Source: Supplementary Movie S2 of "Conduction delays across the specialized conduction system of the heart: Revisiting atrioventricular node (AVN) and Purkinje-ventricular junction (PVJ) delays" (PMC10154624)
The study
The authors optically map electrical activity in the conduction system of perfused rabbit hearts, including the atrioventricular node (AVN) region. The right atrial appendage is cut and pinned down to expose this region.

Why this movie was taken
It records the AVN region during S1-S2 stimulation, in which regular beats (S1) are followed by one premature beat (S2). The electrode is on the interatrial septum slightly above the triangle of Koch. In the matching figure example, S1 is every 300 ms and S2 comes at 140 ms. The heart is stained with the voltage-sensitive dye di-4 ANEPPS; blebbistatin reduces motion. Each pixel sums signals from several cells, including deeper layers (about 200 µm). AVN recordings used 1,000 frames/s and a field of about 5 × 5 mm; playback speed is not given. One panel; the colour scale is not explained, and no clock or scale bar is visible in the frames supplied.

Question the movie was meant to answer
Where and when does electrical activity appear and spread after each stimulus, and does the premature beat differ from a regular one?

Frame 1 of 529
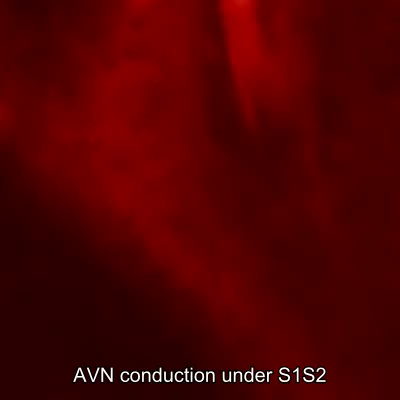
The atrioventricular node is the slow electrical bridge between the atria and ventricles. Atrial myocytes fire fast sodium-driven upstrokes and pass current readily through gap junctions. From work in other preparations, compact nodal cells are small and weakly coupled, and they depend mainly on L-type calcium current, so the impulse lags here before entering the His bundle. That lag gives the ventricles time to fill.

The nodal calcium current recovers slowly, even after the membrane has repolarised. A premature S2 beat arriving from the septum should therefore test which cells are still refractory: atrial muscle may respond while the node conducts late, weakly or not at all. Di-4 ANEPPS reports membrane voltage, and blebbistatin uncouples contraction, so the tissue can fire without much movement.

In this opening frame no excitation wave can be identified, and the preparation is probably between beats, though one frame cannot establish resting potential. The broad oblique band of stronger signal, the narrow strand beside it and the dim area bordering the band probably reflect differences in dye loading, tissue thickness and surface relief more than voltage. The band may include septal and nodal-region muscle, but without landmarks I cannot assign the node or His bundle.

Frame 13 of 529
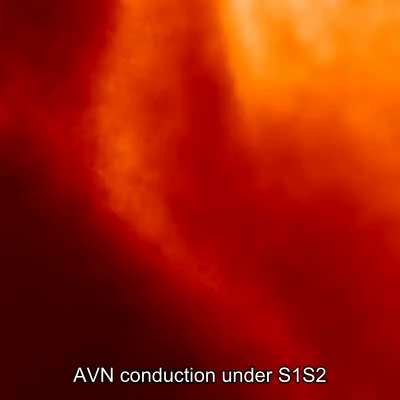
A wave of depolarisation is now entering the AVN region, probably launched by a paced beat, though nothing here identifies it as S1 or S2. Little changes at first. The muscle at and beside the narrow strand then depolarises, and di-4 ANEPPS signal climbs steeply there and advances into neighbouring tissue toward the lower end of the band. This abrupt recruitment fits well-coupled atrial muscle firing on sodium current.

The oblique band starts to respond only a frame or two later, along its outer margin, and its activation lengthens down the band. The tissue between band and strand rises less, so excitation seems to arrive by two routes rather than as one even front. That intervening tissue may be activated later or more weakly, or may simply yield less signal because of depth or dye loading. The dim area beyond the band barely responds, so it is either not connected directly to this muscle, not yet activated, or poor in excitable cells in focus. Since each pixel sums several cell layers, nodal activation cannot yet be separated from overlying atrial muscle.

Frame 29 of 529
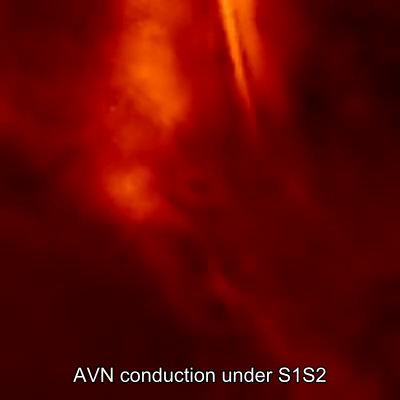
The wave has now swept through the fast atrial muscle in view, and the last activity is collecting in the band. Muscle beyond the strand leads, the tissue between strand and band fills in strongly a few frames behind, and the lower end of the band joins them. That intervening tissue was therefore delayed rather than unresponsive. The dim area still barely responds.

Signal at most atrial sites lasts only about ten frames. It falls first in the early-activated muscle beyond the strand, then toward the lower tissue. If frames are near 1 ms, as the recording rate suggests, this is far too brief for an atrial action potential, so the display probably follows the rate of depolarisation. The fall would then mark the end of each upstroke, with the cells still depolarised.

Most atrial muscle is back near or below its opening level, but the upper band stays almost twice as strong as at the start, with a weaker patch lower down. Uneven baseline fluorescence cannot explain that surplus. It probably comes from later or slower upstrokes, as expected of nodal or transitional cells beneath or within the band, although no separate front can be followed yet. The first strand also stays strong, for reasons the signal does not reveal.

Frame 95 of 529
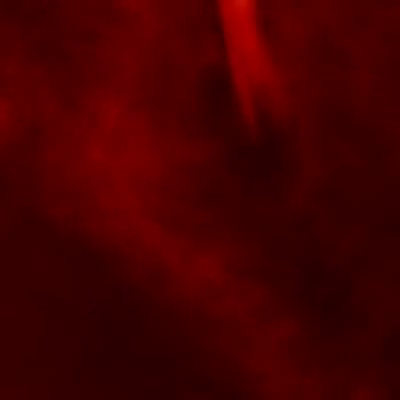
A slow wave now moves through the band to its border with the dim area, well after the fast atrial muscle has fired. The strongest signal gathers into one elongated zone, around frame 32 in the upper band and frame 45 in the middle. It then becomes a narrow oblique stripe along the border at about frames 52–58. Activity thus reaches the border almost 40 frames after the local atrial peak. This orderly, slow advance suits weakly coupled, calcium-dependent nodal or transitional cells, although activation of successive depths could mimic some of the movement.

The upper band brightens a second time, peaking near frame 59, while fine surface folds sharpen within it. No focus travels on from it, so slight movement probably contributes, although repeated nodal activity cannot be excluded. Signal then becomes patchy throughout the band and fades almost everywhere. By frame 95 much of the atrial tissue lies below its opening level, as repolarisation would appear if the display follows rate of voltage change.

A second strand beyond the first brightens while the first dims, then fades, and the first is strongest again now. These may be muscle bundles activated at different times, but their outlines change, so residual motion could contribute. Neither S1 nor S2 can be assigned.

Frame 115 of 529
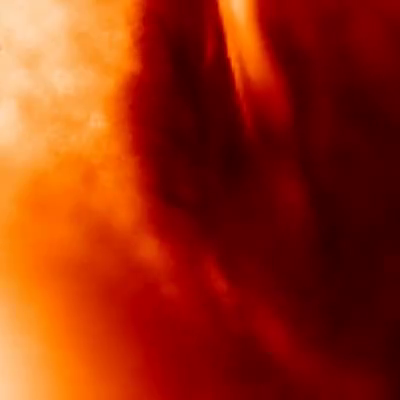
Muscle on the far side of the band from the strands now fires, probably ventricular septum excited through the node and His bundle after the atrial wave has passed. A small focus at its outer edge rises first. Signal then climbs steeply through the upper territory, while a second front spreads inward from the far end of the dim area, with the tissue between them lagging by about a frame. The dim area therefore does hold excitable muscle, activated much later than the atrium.

The delay suits AV conduction. A companion recording from the same paper, labelled with a 150 ms cycle, shows one atrial beat every 150 frames, so one frame here is probably 1 ms. The ventricle then fires about 100 ms after the atrium, close to the delay reported for rabbit hearts paced every 300 ms (PMC4070392). Some 60 ms of it follows the arrival of the slow wave at the border, presumably spent in the distal node and His–Purkinje path, where no signal is resolved.

The new wave stops at a sharp border along the upper band, and most tissue beyond stays near its recovered level, as insulating fibrous tissue between ventricle and atrium would produce. Part of the upper band lights up again, perhaps because deeper ventricular muscle contributes to the same pixels. The first strand also brightens and sharpens while its neighbours do not; motion or another tissue layer may contribute.

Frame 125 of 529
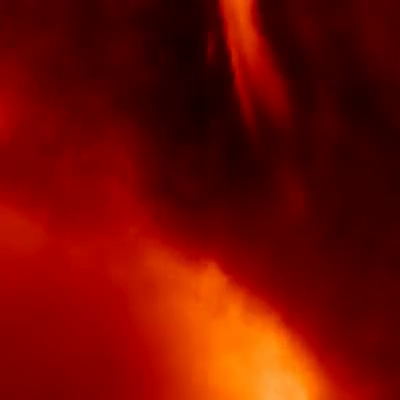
The presumed ventricular wave completes its sweep across the once-dim area and fades behind its front. The upper territory, first to fire, loses signal while muscle at the outer lower side peaks. The peak then crosses to the lower end of the band, where signal persists last. Tissue beyond the sharp curved border barely joins in, which still fits a fibrous atrioventricular boundary.

The signal is brief, about ten frames at most sites, although roughly a hundred frames separate the start of the atrial wave from this one. Rabbit ventricular action potentials typically last at least as long as AV conduction, so a plain voltage display should stay high much longer. This strengthens the reading that the display emphasises rate of depolarisation, with each fall marking the end of the upstroke. Cells still depolarised could therefore look quiet, and repolarisation would show only as a weak dip.

The first strand peaks together with the upper ventricular territory, at about frames 116–117, and then loses much of that rise. Its brightening is thus tied to this beat, although scattered light from firing muscle, a ventricular component in the strand and slight movement would look alike.

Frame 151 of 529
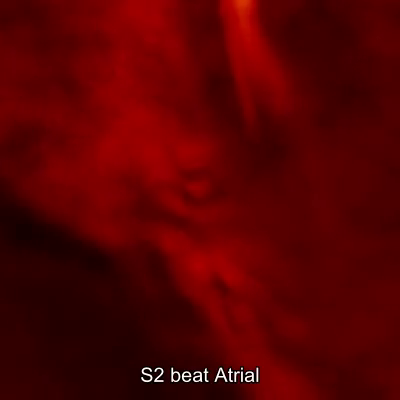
The S1 ventricular activation ends, and the atrial side returns to a responsive state just before the premature beat, which the caption now announces. The earlier sequence was therefore most likely S1, crossing atrium, node and ventricle in turn, and a new stimulus behind the second wave becomes unlikely. No S2 upstroke has formed yet.

Ventricular signal collapses within a few frames, last at the lower end of the band. From about frame 130 the band, adjoining upper tissue and atrial muscle brighten gradually and diffusely, while the ventricular side stays dark. These tissues had sunk below their opening level and mostly only climb back toward it. If the display follows rate of voltage change, that dip and return would be S1 repolarisation coming to an end some 90–130 frames after the upstroke, a plausible atrial action-potential duration at 1 ms per frame.

In that case S2 arrives when atrial sodium channels have only just had time to recover. The early foot of the S2 wave could already contribute in the band, and the sharpening of fixed surface clefts suggests that residual motion does too.

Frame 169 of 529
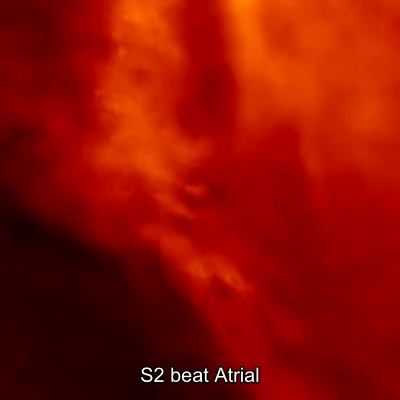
The premature beat now captures the atrial muscle, so enough sodium channels have recovered there for cells to fire again. After a dozen or so frames of slow change, the muscle at and beyond the first strand depolarises steeply within about six frames. The front then reaches toward the lower tissue, with a narrow extension probably following a muscle bundle. The upper band rises at nearly the same time, while the tissue between it and the strand lags, much as in S1. S2 therefore seems to enter by the same two routes.

During the slow phase the atrial muscle and band rise past their opening level, with the band brightening first in fine patches among fixed surface features. This could be weak, slow depolarisation of incompletely recovered cells or residual motion.

S2's steep upstroke comes about 157 frames after S1's. At 1 ms per frame that is some 17 ms longer than the 140 ms coupling of the published example. Slower conduction from the electrode through partly refractory atrium would lengthen the interval, but this recording may simply have used a different coupling. The ventricular side remains quiet, so passage through the node is still untested.

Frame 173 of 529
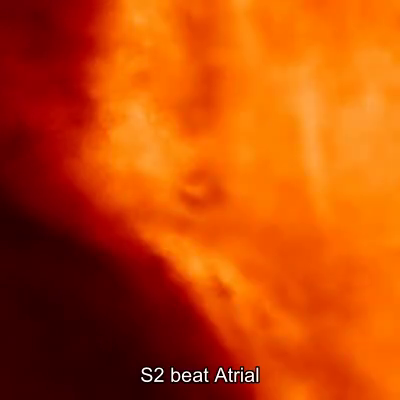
The premature beat now spreads through essentially all the atrial muscle in view, so S2 is not blocked on the atrial side. Over four frames, the tissue between the first strand and the band catches up. Signal climbs along the band's lower part while another front advances through the muscle beyond the strands, and the two close in on a shrinking quiet patch in the lower tissue. That convergence supports the two-route reading, although some of the patch's lag could reflect deeper or slower cells.

If frames are 1 ms and the field is about 5 mm, the lower tissue is recruited at roughly 0.6 m/s. That is typical of sodium-driven atrial muscle (about 0.8 m/s in rabbit, PMC3572393) and far faster than nodal conduction. S1 crossed the same tissue at about 0.8 m/s, so S2 conducts modestly slower here, as expected when some sodium channels have not recovered. The difference is only a frame or so across the field, so it needs caution.

The presumed ventricular side stays dark behind a sharp border, which fits fibrous insulation. Nodal passage remains untested, since after S1 ventricular firing came much later.

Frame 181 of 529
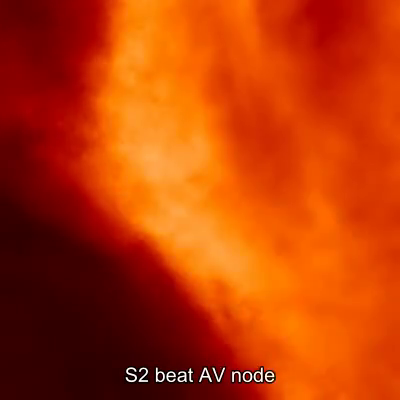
The premature atrial wave finishes its sweep, and activity withdraws into the band, which the caption now links to the AV node. The quiet patch in the lower tissue fills within three frames, so its lag was only a brief delay and the two fronts probably merged there. Signal peaks across the atrial side, highest along the band's lower part, then drops first in the upper muscle beyond the strands and next between strands and band. If the display emphasises upstroke rate, those atrial cells have finished depolarising rather than repolarised.

The S2 response is lower and broader than S1's, most clearly in the muscle beyond the strands, where the peak rises about a fifth less and lasts about a third longer. Slower upstrokes in cells with incompletely recovered sodium channels would do this, so S2 captured the atrium but did not excite it quite normally.

The band also weakens but outlasts its neighbours, as S1 activity did. Slower calcium-dependent upstrokes in nodal or transitional cells would prolong it, though its high peak probably includes fast atrial muscle in the same pixels. No separate nodal front is resolved yet. The ventricular side stays quiet, so S2 may have reached the node's input, but passage through it remains unproven.

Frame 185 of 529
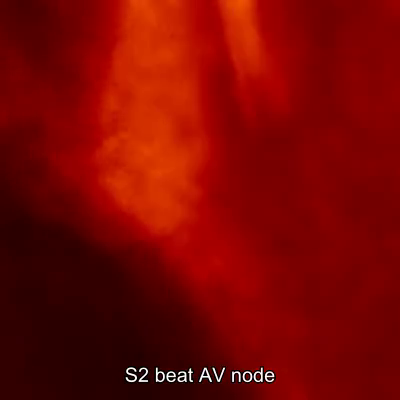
The atrial response to S2 is ending, leaving its slowest signal in the upper and middle band. The lower tissue and the muscle beyond the strands fade together within about four frames, with little sign of a travelling front. At roughly 1 ms per frame that is too quick for atrial repolarisation, so it better fits sodium-driven upstrokes finishing almost together while the cells stay depolarised.

The band's lower end was about as strong as its middle but now drops much further, and the remaining activity draws back from that end. This supports my suggestion that fast atrial muscle contributed to the high peak there. The middle band's slower decline could reflect calcium-dependent upstrokes in nodal or transitional cells, or staggered activation through its depth. The first strand also persists, however, as it did between waves, so baseline signal or motion may contribute. The presumed ventricular muscle remains quiet, leaving nodal passage unproven.

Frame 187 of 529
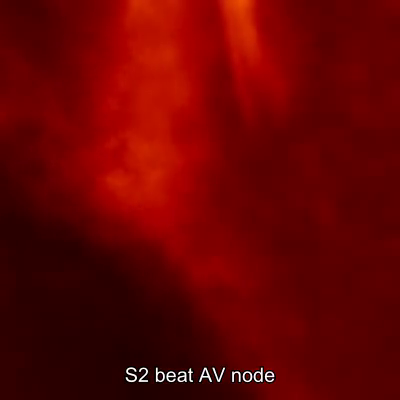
The fast atrial part of the S2 response is now dying away within the band, leaving a slower remainder. Over two frames the band weakens along its whole length, by similar amounts in its core, strand-facing side and lower end and by less along its outer margin. The tissue just outside that margin also falls slightly. Atrial muscle elsewhere and the lower end are nearing their opening level, but the upper and middle band remains about one and a half times as strong as at the start.

That surplus is still shrinking and has no moving front, so it could be the tail of slow upstrokes in nodal or transitional cells, or late activation through the band's depth. Its persistence after the fast muscle has finished means that the nodal response need not be over. After S1, activity likewise lingered in this region before moving on toward the ventricular border. The first strand dims proportionally less than the muscle around it, so another source, such as baseline signal or motion, may contribute there.

The ventricular muscle stays quiet. By S1's timing its response would not be due yet, so this silence does not show nodal block.

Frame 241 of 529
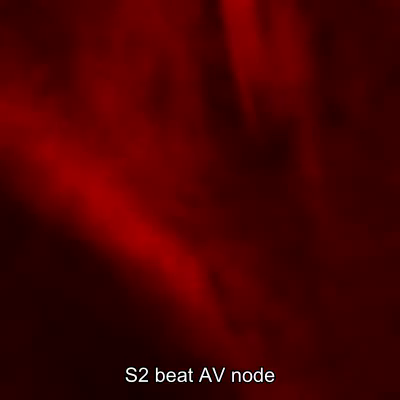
The premature beat now travels slowly through the band, very probably through nodal or transitional cells, so S2 has entered the AV node and is not blocked at its input. After the fast atrial signal fades, the residual activity gathers into a compact focus in the upper band. The focus moves down toward the ventricular border, then spreads into a narrow oblique stripe along it and weakens. S1 followed much the same path, but S2 takes nearly twice as long. It reaches the upper band about 26 frames after the local atrial peak and the middle band about 51, against 13 and 26 for S1, and by frame 241 it is only now filling the border.

If frames are 1 ms and the field is about 5 mm, activity advances at roughly 0.04–0.06 m/s, about two thirds of its S1 speed. That is within the range reported for the rabbit slow nodal pathway (0.02–0.10 m/s, PMC3572393). The stripe is also only about half as strong as S1's. Slower, weaker upstrokes fit calcium current that has not fully recovered, the classic decremental behaviour of the node, although layers activating in turn at different depths could mimic some of the movement.

The ventricular side has not ignited. The impulse may be dying out, or passing into His fibres too small or deep to resolve; by S1's timing, a ventricular response is not yet due.

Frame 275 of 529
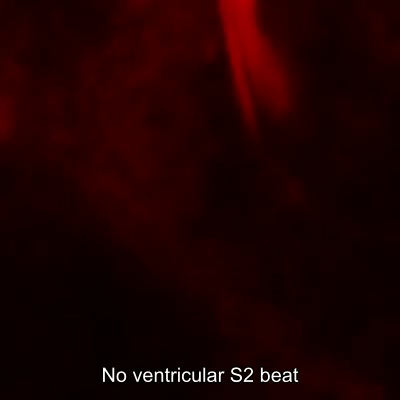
The premature beat dies away at the ventricular border, and the caption now states that no ventricular beat follows. S2 captured the atrium and slowly crossed the presumed nodal tissue, but the stripe along the border fades over about 30 frames with no front beyond it. The silence alone does not yet prove block. S1's ventricular firing came about 60 frames after its wave peaked at the border, and S2 peaked there only near frame 244, so a conducted beat would be due at about frame 304 or later.

The likeliest failure is in the distal node or its junction with the His bundle, where incompletely recovered calcium current would give upstrokes too weak to excite the next cells; the slow, weak arrival of S2 fits this. Refractory His–Purkinje or ventricular tissue remains possible, since no His signal is resolved. Such filtering protects the ventricles from early atrial beats.

As the stripe blurs and fades, signal sinks below its opening level almost everywhere, including the ventricular muscle that S2 never excited. In a rate display this dip would be repolarisation, about 155–160 frames after S1's ventricular upstroke and 100 after S2's atrial one, both plausible at 1 ms per frame. Its near-simultaneity across the field means motion or a shared baseline shift may also contribute. The first strand stays bright and does not share the dip.

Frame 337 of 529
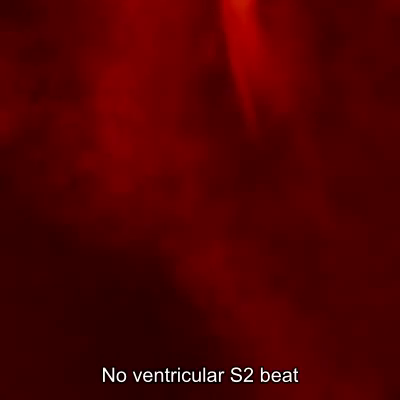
The ventricle still does not fire, which strengthens the case for S2 block. At frame 337, nearly 170 frames after S2's steep atrial upstroke and more than 90 after S2 peaked at the border, no front has crossed the presumed ventricular side. S1 needed about 100 and 60. Slow nodal conduction alone now looks a less likely explanation.

Signal instead climbs gradually almost everywhere over some 50 frames. The ventricular side recovers first, half way back by about frame 295 and then steady at its low opening level. The atrial muscle and lower band follow near frame 302, and the upper band near 318. No clear front travels, and the change is far slower than the atrial upstroke, so neither a new stimulus nor a nodal echo beat is evident.

If the display follows rate of voltage change, the low point around frames 276–288 would be repolarisation and this climb its end, as cells return to rest. The levels agree, since most tissue stops near where it began, and the timing suits S1 ventricular and S2 atrial recovery at 1 ms per frame. The late return of the upper band could reflect longer action potentials there, but slight motion or baseline drift would also delay it. Diastolic depolarisation of nodal cells cannot be excluded in the band.

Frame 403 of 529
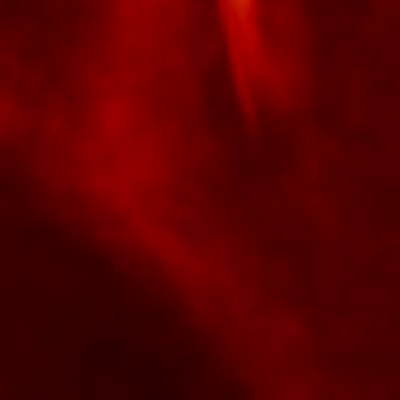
The ventricle remains silent about 235 frames after S2's steep atrial upstroke, more than twice S1's delay, so S2 block is now the firmest reading. The atrial muscle shows no new propagated wave either, which argues against a nodal echo returning to the atrium.

The presumed nodal band is less steady. It first weakens and narrows, its lowest level coming around frames 359–370, then strengthens over the next 30 frames or so, most in its upper and middle parts, while the ventricular side stays dark beyond the border. Nodal cells can depolarise slowly in diastole, so this could be pacemaker-like drift in the band, but no front emerges from it.

Fine surface features sharpen and then blur during the same change, so motion or baseline drift is at least as likely. The atrial and ventricular muscle meanwhile stay close to their opening level, so this dip is largely confined to the band and does not undo the view that the earlier climb was a return to rest. Slow brightening of the band without a moving front should not be taken as nodal conduction.

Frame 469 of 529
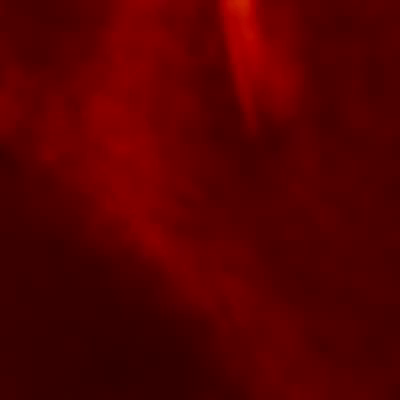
The preparation stays electrically quiet, with neither atrium nor ventricle firing a new propagated beat. By now about 300 frames have passed since S2's steep atrial upstroke, roughly three times S1's atrioventricular delay, so a very late conducted beat is no longer a realistic alternative to block. No echo returns to the atrial muscle, and no sinus or paced beat has yet arrived. If frames are 1 ms, such a pause is plausible after the last stimulus, since pacing can briefly suppress the sinus node.

The presumed nodal band brightens slightly more in its upper and middle parts until about frames 414–436, then slowly fades to near or below its starting level without launching a front. Nodal pacemaker cells would be expected to keep depolarising toward threshold, so this reversal weakens my suggestion of diastolic drift. Small residual motion or baseline variation now seems likelier, and the first strand's persistent brightness still fits uneven baseline fluorescence.

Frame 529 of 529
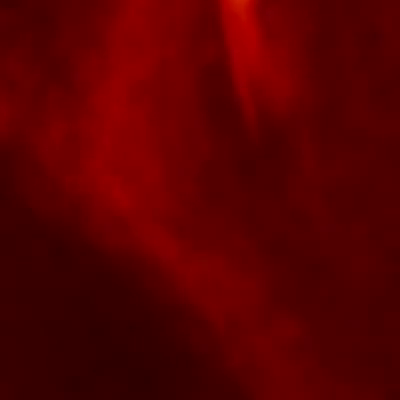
The premature beat ends as an atrial and nodal-input event without a ventricular response: about 360 frames after S2's atrial upstroke, no new wave has crossed the border and no echo has returned. S1 passed through to the ventricle, whereas S2 captured the atrium, entered the presumed node and failed beyond it, as expected if distal nodal cells or the His pathway were still refractory.

The band does brighten once more, broadly and in place, peaking around frames 499–509 and fading by 529 without launching a front. Fine surface folds and the ventricular border sharpen with the peak, so slight tissue movement probably contributes. Similar swells recur roughly 70–100 frames apart; at 1 ms per frame that is much faster than typical rabbit AV junctional pacemaking, further weakening my diastolic-drift idea. Subthreshold nodal oscillation cannot be excluded, but the movie gives no evidence that it propagates.

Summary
Atrial muscle conducts quickly using sodium current. The AV node conducts slowly, mainly on calcium current that recovers late, so it delays regular beats and can stop early ones. Here S1 depolarised the atrial muscle from about frame 11, and a slow wave then moved down the presumed nodal band, reaching its ventricular border near frame 58. The presumed ventricular muscle fired around frames 110–124, roughly 100 frames after the atrium. A companion movie labelled with a 150 ms cycle shows one beat every 150 frames, so each frame is probably 1 ms.

S2 captured the atrium near frame 168, about 157 frames after S1, with slightly weaker and slower upstrokes, and by frame 181 had crossed all the atrial muscle in view. It then followed the band toward the same border, but took nearly twice as long as S1 and arrived at about half the strength, peaking there near frame 244 before fading by 275. No ventricular front or returning atrial echo appeared through frame 529. S2 was therefore blocked beyond the node's input, probably because distal nodal or His cells were still refractory. The display probably emphasises rate of depolarisation, so repolarisation shows only as weak dips.

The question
The movie answers most of this. S1 goes from atrium to presumed node to ventricle (frames 11–124), whereas S2 goes from atrium to presumed node (frames 168–244) and no further. The caption confirms the missing ventricular beat, and the silence to frame 529 rules out simple delay. The atrial waves follow the same pattern, both seeming to enter by two routes, with S2 only modestly slower. The larger difference is in the band: after the local atrial peak, S1 reaches its upper part, middle and border in about 13, 26 and 39 frames, S2 in about 26, 51 and 67. Slowing and weakening thus come before failure. The exact block site and any His signal remain unresolved, because pixels mix tissue depths. The stimulus itself is not visible, so the true coupling interval is unknown.

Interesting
1. The S2 nodal wave reaches the ventricular border late and weak before fading. This suggests decremental conduction failing in the distal node or at the His junction (moderately sure). Microelectrodes along the band plus a His electrogram, with S1–S2 intervals varied, would locate the failure.

2. After S1, ventricular muscle fires from at least two places: first the upper territory, then a front from the far end of the dim area (frame 115). The tissue between lags by only about a frame. A similar split appears in the companion sinus-rhythm movie, so it is unlikely to be an effect of pacing. It may reflect separate Purkinje or bundle-branch exits, though one wave surfacing at different depths is possible (fairly sure of the pattern, unsure of the cause). Wider mapping with local Purkinje recordings or ablation would test it.

3. After block, the band brightens and fades repeatedly, about 80 frames apart, without a propagated beat. It also drifts, but less, in the quiet interval of the sinus-rhythm movie. Subthreshold nodal oscillation is possible, but slight motion is likelier because surface folds sharpen during these changes (low confidence in a biological cause). Ratiometric voltage imaging with microelectrodes would separate them.

